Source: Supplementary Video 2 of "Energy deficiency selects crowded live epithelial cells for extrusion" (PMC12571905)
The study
The authors film cultured epithelial monolayers (MDCKII, a dog kidney epithelial cell line) and mouse lung slices to ask what happens to a live cell before extrusion, the process in which a cell is squeezed out of the layer, and what marks a particular cell for it.

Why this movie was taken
It is part of the basic description of extrusion in a monolayer; the caption names no drug, knockdown or osmotic treatment. It is a single-panel, greyscale phase-contrast time-lapse with no fluorescent marker. Brightness is optical contrast, affected by cell thickness, shape and edges, and does not report a specific molecule. The clock at top left is h:min according to the caption and runs from 00:00 to 02:34. The caption says one image every 2 min, but 155 frames over this clock fit about 1 min per frame, so the interval is uncertain. No scale bar is visible in the supplied frames.

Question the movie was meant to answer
Does the appearance of a cell or its surroundings change over time in relation to extrusion, and if so where, when and for how long?

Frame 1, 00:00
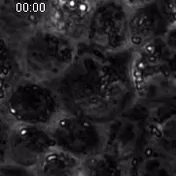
This confluent MDCKII monolayer is a sheet of kidney epithelial cells, held together by tight and adherens junctions and anchored to the substrate below. The sheet keeps its barrier and cell number by balancing division against loss. Earlier work showed that crowding, sensed partly through the stretch-activated channel Piezo1, can send live cells out. The leaving cell signals to its neighbours through sphingosine-1-phosphate, and an actomyosin ring contracts around it while the neighbours close beneath, so no hole opens. What singles out one cell beforehand is less clear, and this movie asks whether a cell or its borders change visibly before it leaves.

At the start, the sheet appears continuous and at rest. The large central cell looks broad and low: its body has little contrast, with granules, probably vesicles and other organelles, clustered beside what may be the nucleus. Its edges merge softly into its neighbours, without the bright rim expected where a cell rounds up or pulls away at a steep edge. Small refractile bodies in several cells are probably vacuoles, lipid droplets or debris, and the brighter granular patch at the upper edge could be a thicker or stressed cell. Nothing yet identifies which cell, if any, will extrude.

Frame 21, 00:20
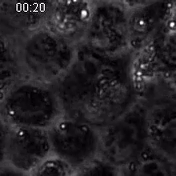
The monolayer stays intact over these 20 minutes, and most of the visible activity is inside the cells. In the large central cell, the granules beside the probable nucleus go from a loose string to a more compact cluster, while the cell keeps roughly its footprint and its low-contrast, merging edges. Vesicles and other organelles carried by motors along microtubules would probably rearrange on this timescale, although small changes in cell height or focus could also alter their contrast.

Along this cell's border with its neighbour toward the right, the row of refractile bodies shifts and partly regroups, but the bright edge beside it was there from the start and does not spread around the cell. A body in the cell above that neighbour becomes strongly refractile after about 13 minutes, perhaps a vacuole or droplet moving into focus. No cell rounds up or lifts, and no border opens persistently, so this is still a baseline, without a clear candidate for extrusion.

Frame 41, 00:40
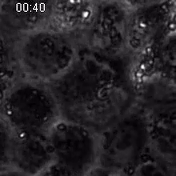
The monolayer still holds together with no cell leaving, and the clearest change remains inside the large central cell. Its granules, compact at 00:20, thin out and draw into a curled arc against the probable nucleus by about 00:30 to 00:40. Motor-driven traffic of vesicles and other organelles near the nucleus would probably do this, and it need not have anything to do with extrusion.

A short pale line along this cell's upper side, toward the neighbour with the refractile row, is clearer by 00:40. It was already faintly visible near 00:27 and does not extend around the cell, so it could be a fold, a slight height step or a border, not evidence of separation. The row itself resolves into more distinct round bodies, probably vacuoles or droplets, while the bright edge beside it stays local. A body in the rounded cell below loses its bright centre by about 00:30, perhaps through movement or focus. No cell stands out as an extrusion candidate.

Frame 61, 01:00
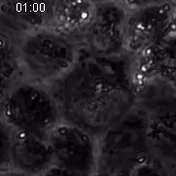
The sheet stays closed and no cell leaves, but some borders become easier to see. The pale band between the two lower cells, which has been brightening slowly since the first half hour, peaks at about 00:54, and a faint line now separates the large central cell from its upper neighbour. Small differences in cell height or membrane overlap along the junctions could do this. The change is gradual and confined to particular borders, with no jump in overall contrast, so at most a slow focus drift contributes. None of these lines forms a bright rim around one cell, so they do not yet show shrinkage or detachment.

In the central cell, the curled granule arc opens into separate bodies from about 00:44, and by 01:00 a bright pair and a line of smaller bodies lie beside the probable nucleus. The earlier compaction was therefore reversible, which favours ordinary organelle traffic over a step toward extrusion. The bodies in the row toward the right become more distinct without the row moving far. The granular cell at the upper edge now shows separate round bodies, probably vacuoles or droplets; it may be stressed, but it has not visibly lifted.

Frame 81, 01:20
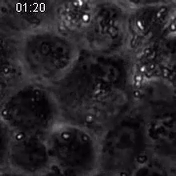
The monolayer still holds together and no cell leaves, and its borders change little. The oval cell above and to the left of the central cell has a fairly even pale margin, but this has been evening out gradually since the start and does not appear in one step. The pale patch over the rounded lower cell brightens again from about 01:07, only back toward its level in the first half hour. Slight differences in cell height, sloping cell edges or a wider space between cells could each do this. The line above the central cell and the band between the lower cells soften slightly, so those earlier border changes did not progress to separation.

In the central cell, the granules regroup beside the probable nucleus from about 01:13, again suggesting reversible organelle traffic. A small refractile body lies at the edge of the lower-left neighbour at 01:16-01:17, and one like it appears at the central cell's lower margin at 01:18 and at two further places over that cell by 01:20. If it is a single body, it crosses a cell border and moves about a third of the cell's width in a minute, which suits a particle drifting over the sheet better than an organelle. Bodies in the right-hand row dim or shift individually, and the edge beside them sharpens from 01:17 but remains local. No extrusion candidate is secure.

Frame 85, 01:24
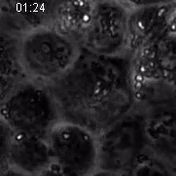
The monolayer remains closed, and the one border that changes clearly is the large central cell's right-hand edge. A dark line there sharpens and shifts slightly outward at 01:23-01:24, while the overall contrast of the sheet and the oval cell's pale surround stay as they were, so a general focus shift does not explain it. A steeper cell side or a slightly wider space between the two cells could. On one border, and for a minute or two, this is too small to single out the central cell, and the oval cell gives no stronger reason to expect extrusion.

Refractile bodies keep turning up over the central cell in a different place in successive frames to 01:23, again more like particles drifting above the sheet than organelles. The granules beside the probable nucleus separate into a few distinct bodies, consistent with continuing organelle traffic. The pale patch over the rounded lower cell becomes a thinner, more even arc by 01:24, without the cell contracting or lifting.

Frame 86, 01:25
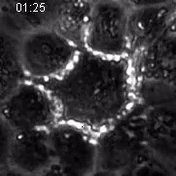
The large central cell becomes the clear candidate for extrusion, because its borders change abruptly within one frame, a minute by the clock. Intensely bright, beaded segments now trace most of its boundary and already run a short way along the borders between its neighbours, where these meet the central cell. Distant cells keep much the same contrast, so a general focus shift is unlikely.

The likeliest reading is sudden shrinkage: the cell loses volume, its sides steepen and fluid-filled spaces open along the junctions. Its dark body pulls in along the lower and right sides and looks very roughly a sixth smaller than its outline at 01:24, although the bright band hides the true edge. The beading could reflect pockets of fluid between points still held by adhesions. In other cells, shrinkage without an osmotic challenge follows net loss of potassium chloride, with water following (PMC7835517); here that is a guess. Actomyosin contraction, neighbour shrinkage or fluid pumped into the lateral spaces remain possible.

Most of the cell's granules fade from view, perhaps as its height changes. It has not rounded up or left.

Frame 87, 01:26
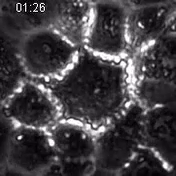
The border change now spreads outward from the large central cell, so within about one frame it involves much more of the neighbours' borders with each other. The lower-left neighbour, bright mainly on its central-cell side at 01:25, becomes almost fully ringed. The short bright segments between the upper neighbours lengthen away from the central cell, and new ones appear along borders beyond the lower-right neighbour, a full cell away.

One explanation is that fluid from the first gaps spreads through the connected lateral spaces below the tight junctions, prying neighbouring borders apart. Alternatively, the neighbours may be shrinking too, or being pulled, perhaps after a fast signal such as calcium or ATP; phase contrast cannot separate these.

Around the central cell, many beads merge into thicker bands with a scalloped inner edge, as if the membrane bows between remaining attachments. Its dark body draws in further and is now about a quarter smaller than its outline at 01:24, with the caveat that the bright bands blur the edge. This strengthens the shrinkage reading. It has not rounded up or lifted.

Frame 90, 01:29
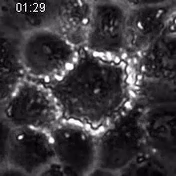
The outer part of the border change reverses within about 3 minutes, while the large central cell's borders stay altered. The farthest borders, beyond the lower-right neighbour, largely fade by 01:28. Those between the upper neighbours lose their outer stretches first and are left with only traces near the central cell by 01:29. The lower-left neighbour's ring also breaks up on its outer side.

This retreat suggests that the spaces between neighbours close as fluid drains or is reabsorbed, or as those cells regain volume. Phase contrast cannot tell which, but the reversal argues against lasting junction damage there. The central cell's scalloped edge barely moves and its dark body stays nearly as small as at 01:26, so its membrane probably remains pinned at adhesions, though some thick bands between it and the upper neighbours split back into separate beads, perhaps as gaps start to shrink.

With the earliest and most persistent change, the central cell remains the likely source and leading candidate, strengthening the 01:25 reading. It has shrunk and not yet recovered, but it has not rounded up or lifted.

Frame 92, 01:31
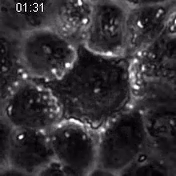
The reversal now reaches the large central cell: gaps along its upper and right borders close while its lower border lags. Closure is gradual to 01:30, then abrupt. By 01:31 the beaded upper band becomes a smooth, thin arc following the neighbours' convex sides, and the scalloped edge is lost there. The central cell's visible dark body grows by about a third between 01:29 and 01:31, most of it in the last minute, reaching out toward these neighbours and into the arms between them. It probably re-expands or spreads into the lost space, through volume recovery or renewed adhesion, although part of the gain is simply the bright bands thinning. Neighbours swelling back, or fluid draining away, could contribute.

Isolated bright beads remain around the oval cell and on the right, perhaps trapped fluid pockets. Round bodies become distinct in the lower-left neighbour, facing the central cell; they could be vacuoles or endocytosed fluid, but their origin is unproven.

The scalloped edge I described as pinned was therefore only temporarily held, at least above and to the right. This roughly six-minute episode has been largely reversible, without rounding or lifting, so it need not commit the cell to extrusion.

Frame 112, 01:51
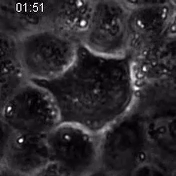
The large central cell settles into a changed state without leaving: the fluid-filled gaps close, but its contacts do not return to their soft, low-contrast baseline. Its lagging lower border loses the scalloped edge by 01:34, probably as membranes come back together. The isolated beads then shrink and fade over 10 to 20 minutes, most clearly around the oval cell, as expected if trapped fluid pockets slowly drain or are resorbed.

By 01:51 a smooth, broader pale margin follows most of the central cell's boundary, where rounded neighbours bulge against its concave sides. This suggests a lasting height difference, from incomplete volume recovery, altered junction tension or neighbour swelling; phase contrast cannot say which side is taller. My "largely reversible" therefore fits the gaps better than the cell's shape.

The lower-left neighbour's round bodies dim but persist near the shared border, so they are more likely vesicles or vacuoles than open gaps. The central cell's visible area grows by nearly another tenth by 01:34, close to its outline before the episode, and then holds nearly constant to 01:51. Its footprint has therefore recovered, whatever its volume, and it has not rounded up or lifted.

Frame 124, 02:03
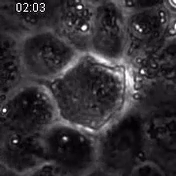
The large central cell now begins to contract, the strongest sign so far that it is extruding, about 35 minutes after its borders first gaped. The change starts slowly: to about 01:59 its scalloped sides straighten as the neighbours' bulges flatten, probably because junction tension rises or pressures between the cells shift. It then speeds up. Between 02:01 and 02:03 the arms reaching between neighbours withdraw, leaving a compact polygon with a smaller visible outline. The neighbours keep pace, with the oval cell becoming angular and no open hole appearing.

Unlike at 01:25, the edge is smooth and not beaded, which fits actomyosin contraction better than fluid-filled gaps, though myosin is not labelled. A dark line inside the thick bright margin, strongest above and to the right, suggests a steep or folded edge, perhaps with neighbours sliding underneath. The cell's grainier interior suggests thickening.

The "settled" state at 01:51 was therefore a pause; this sequence links the earlier episode to extrusion but does not prove it caused it.

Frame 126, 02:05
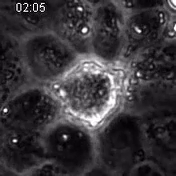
The large central cell now contracts quickly and probably starts to round up, so extrusion looks well under way, though it has not left the sheet. Its body draws in first along the right and lower-right at 02:04, then on all sides by 02:05, losing very roughly a third of its visible area in two minutes. The thick bright rim now lies inside the dark line and the interior is coarsely granular, as expected if the cell is becoming taller with steep sides. Actomyosin contraction, in the cell or in a ring shared with its neighbours, would act this fast; further volume loss may add to it.

At the upper right the dark line stays near the old border while the body retreats, so it more likely marks a membrane fold or remaining contact than the cell's steep edge, as I suggested at 02:03. Fine streaks there could be stretched membrane or retraction fibres. A pale zone, probably thin neighbour margins advancing, fills the vacated space without an obvious hole. Bright bodies at the left tip may be small blebs.

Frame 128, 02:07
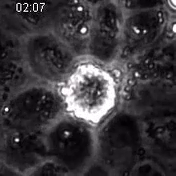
The large central cell rounds up out of the plane of the sheet, so extrusion is now hard to doubt, though it has not come free. Its bright rim thickens inward within two minutes until only a small, coarsely granular centre stays dark, as expected of a tall cell with steep sides; at this height, the halo makes its true edge hard to measure.

Contraction has shifted sides: the right edge, which drew in first, now nearly holds, while the left tip withdraws. The bodies there enlarge and cluster, and the left margin becomes knobbly, supporting blebs, probably cytoplasm pushed out under cortical actomyosin pressure. Blebbing alone does not show whether the cell is dying.

The lower corner stays pointed between two neighbours, so contact probably persists there. Curved dark lines hug the cell above and at the lower right, perhaps folded membrane or advancing neighbour edges, with no obvious hole. The streaks at the upper right give way to a round body, possibly membrane left behind by the retreating cell.

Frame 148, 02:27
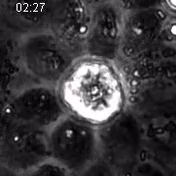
The large central cell completes its rounding by about 02:14-02:17, then stays over the same site, probably extruded from the plane of the sheet but still attached or resting on top. Its pointed lower corner persists at 02:10 and is nearly gone by 02:14, so that contact has probably let go or been drawn in. The left-hand blebs also retract, leaving a smoother margin, although a shallow bulge returns on that side by 02:26-02:27.

The upper-right body merges with the cell's outline by 02:14 and flattens into it by 02:24, so it was more likely a bleb or tethered membrane than the discarded fragment I suggested. The bright disc slowly widens, gaining roughly a tenth in area from about 02:10 to 02:27, perhaps because cortical tension relaxes, the cell regains volume or its body spreads over its neighbours.

Nested margins encircle it with no visible hole, consistent with neighbours closing beneath, though optical fringes may contribute. Bright bodies at its centre, perhaps organelles or folded membrane, persist after 02:14. The cell does not fragment, which argues against advanced apoptosis without proving it is alive.

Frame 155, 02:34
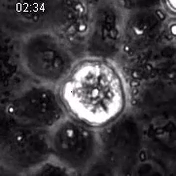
The extruded cell stays over its original site to the end of the movie, and its surface remains active. On its left side a notch deepens at 02:28-02:29 and sets off a rounded lobe that persists to 02:34, probably a large, slow bleb or a fold in the cell surface. Its upper-right margin loses its saturated rim and turns grey and textured while the outline there holds or edges slightly outward, so this side is probably sloping more gently as cortical tension eases or the cell regains volume. That favours the slight relaxation noted at 02:27 over further contraction. Inside, the central body becomes rounder while the rod-like one beside it fades by about 02:32, perhaps organelles or folded membrane rearranging. The cell does not fragment, but its viability remains untested.

The dark line on its right becomes smoother and more continuous, and the neighbours stay tightly packed around it, so the sheet seems to have resealed, though closure beneath is hidden.

Overall, this cell's borders gaped for about six minutes while its visible body shrank by about a quarter and recovered, some 35 minutes before contraction. One cell shows that order, not cause, and final detachment is never seen.

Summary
An epithelial monolayer keeps its barrier while losing cells by shrinking a cell's contacts and closing ranks around it. For 85 minutes this MDCKII sheet stays closed, with mostly reversible organelle traffic inside the central cell. At 01:25 that cell's borders abruptly gape, and by 01:26 its visible body is about a quarter smaller, probably because it loses volume and fluid fills the lateral spaces. By 01:26 gaps extend along borders between its neighbours. The outer gaps retreat by 01:29, the upper and right ones close by 01:31 and the lower one by 01:34, as the cell regains nearly its earlier outline, while trapped pockets linger for up to 20 minutes. The cell then pauses, with altered, smooth margins. From about 01:59 its sides straighten and it contracts; by 02:03 its arms withdraw, and by 02:07 it is rounding and blebbing, probably driven by actomyosin contraction. Rounding finishes by 02:14 to 02:17. The cell remains over its site to 02:34, widening slightly and forming a new lobe, with neighbours packed tightly around it. Final detachment and closure beneath it are not visible.

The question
The movie answers this partly: for this one cell, timing and place are clear. Its appearance and surroundings change before extrusion: its borders brighten in beads at 01:25, about 35 minutes before clear contraction. The main episode lasts about six minutes at most borders and nine at the lower one. It is strongest around the future extruding cell and briefly involves neighbours. The frames at 01:20 and 01:29 show the contrast, and those at 02:03 and 02:34 link it to the same cell. Its right-hand border sharpens slightly a minute or so earlier, but nothing before 01:25 securely marked it. Shrinkage is the likeliest reading, because the visible outline falls and recovers with the gaps, but bright bands blur that outline, volume was not measured, and one cell cannot show that gaping causes or predicts extrusion.

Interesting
First, gaping spreads to borders a full cell away, and the outermost close first. Fluid could move through connected lateral spaces, or a signal could make neighbours shrink. I am confident of the spread, not the mechanism. A fluorescent tracer in the lateral spaces, calcium imaging and single-cell volume measurement could separate these.

Second, about 25 to 30 minutes separate gap closure from contraction, and the contacts stay altered although the footprint recovers. The first episode could prime a slower contractile programme, or the two could be independent. The delay is clear; the link is tentative. Imaging myosin and volume in many cells, with potassium or chloride channels blocked before the episode, would test it.

Third, round bodies appear in the lower-left neighbour, facing the central cell, by 01:31 and persist past 01:51. They could be vacuoles of endocytosed gap fluid or membrane, or existing organelles moving into focus. My confidence is low. Extracellular dextran and labelled membrane, followed through gap closure, could test uptake.

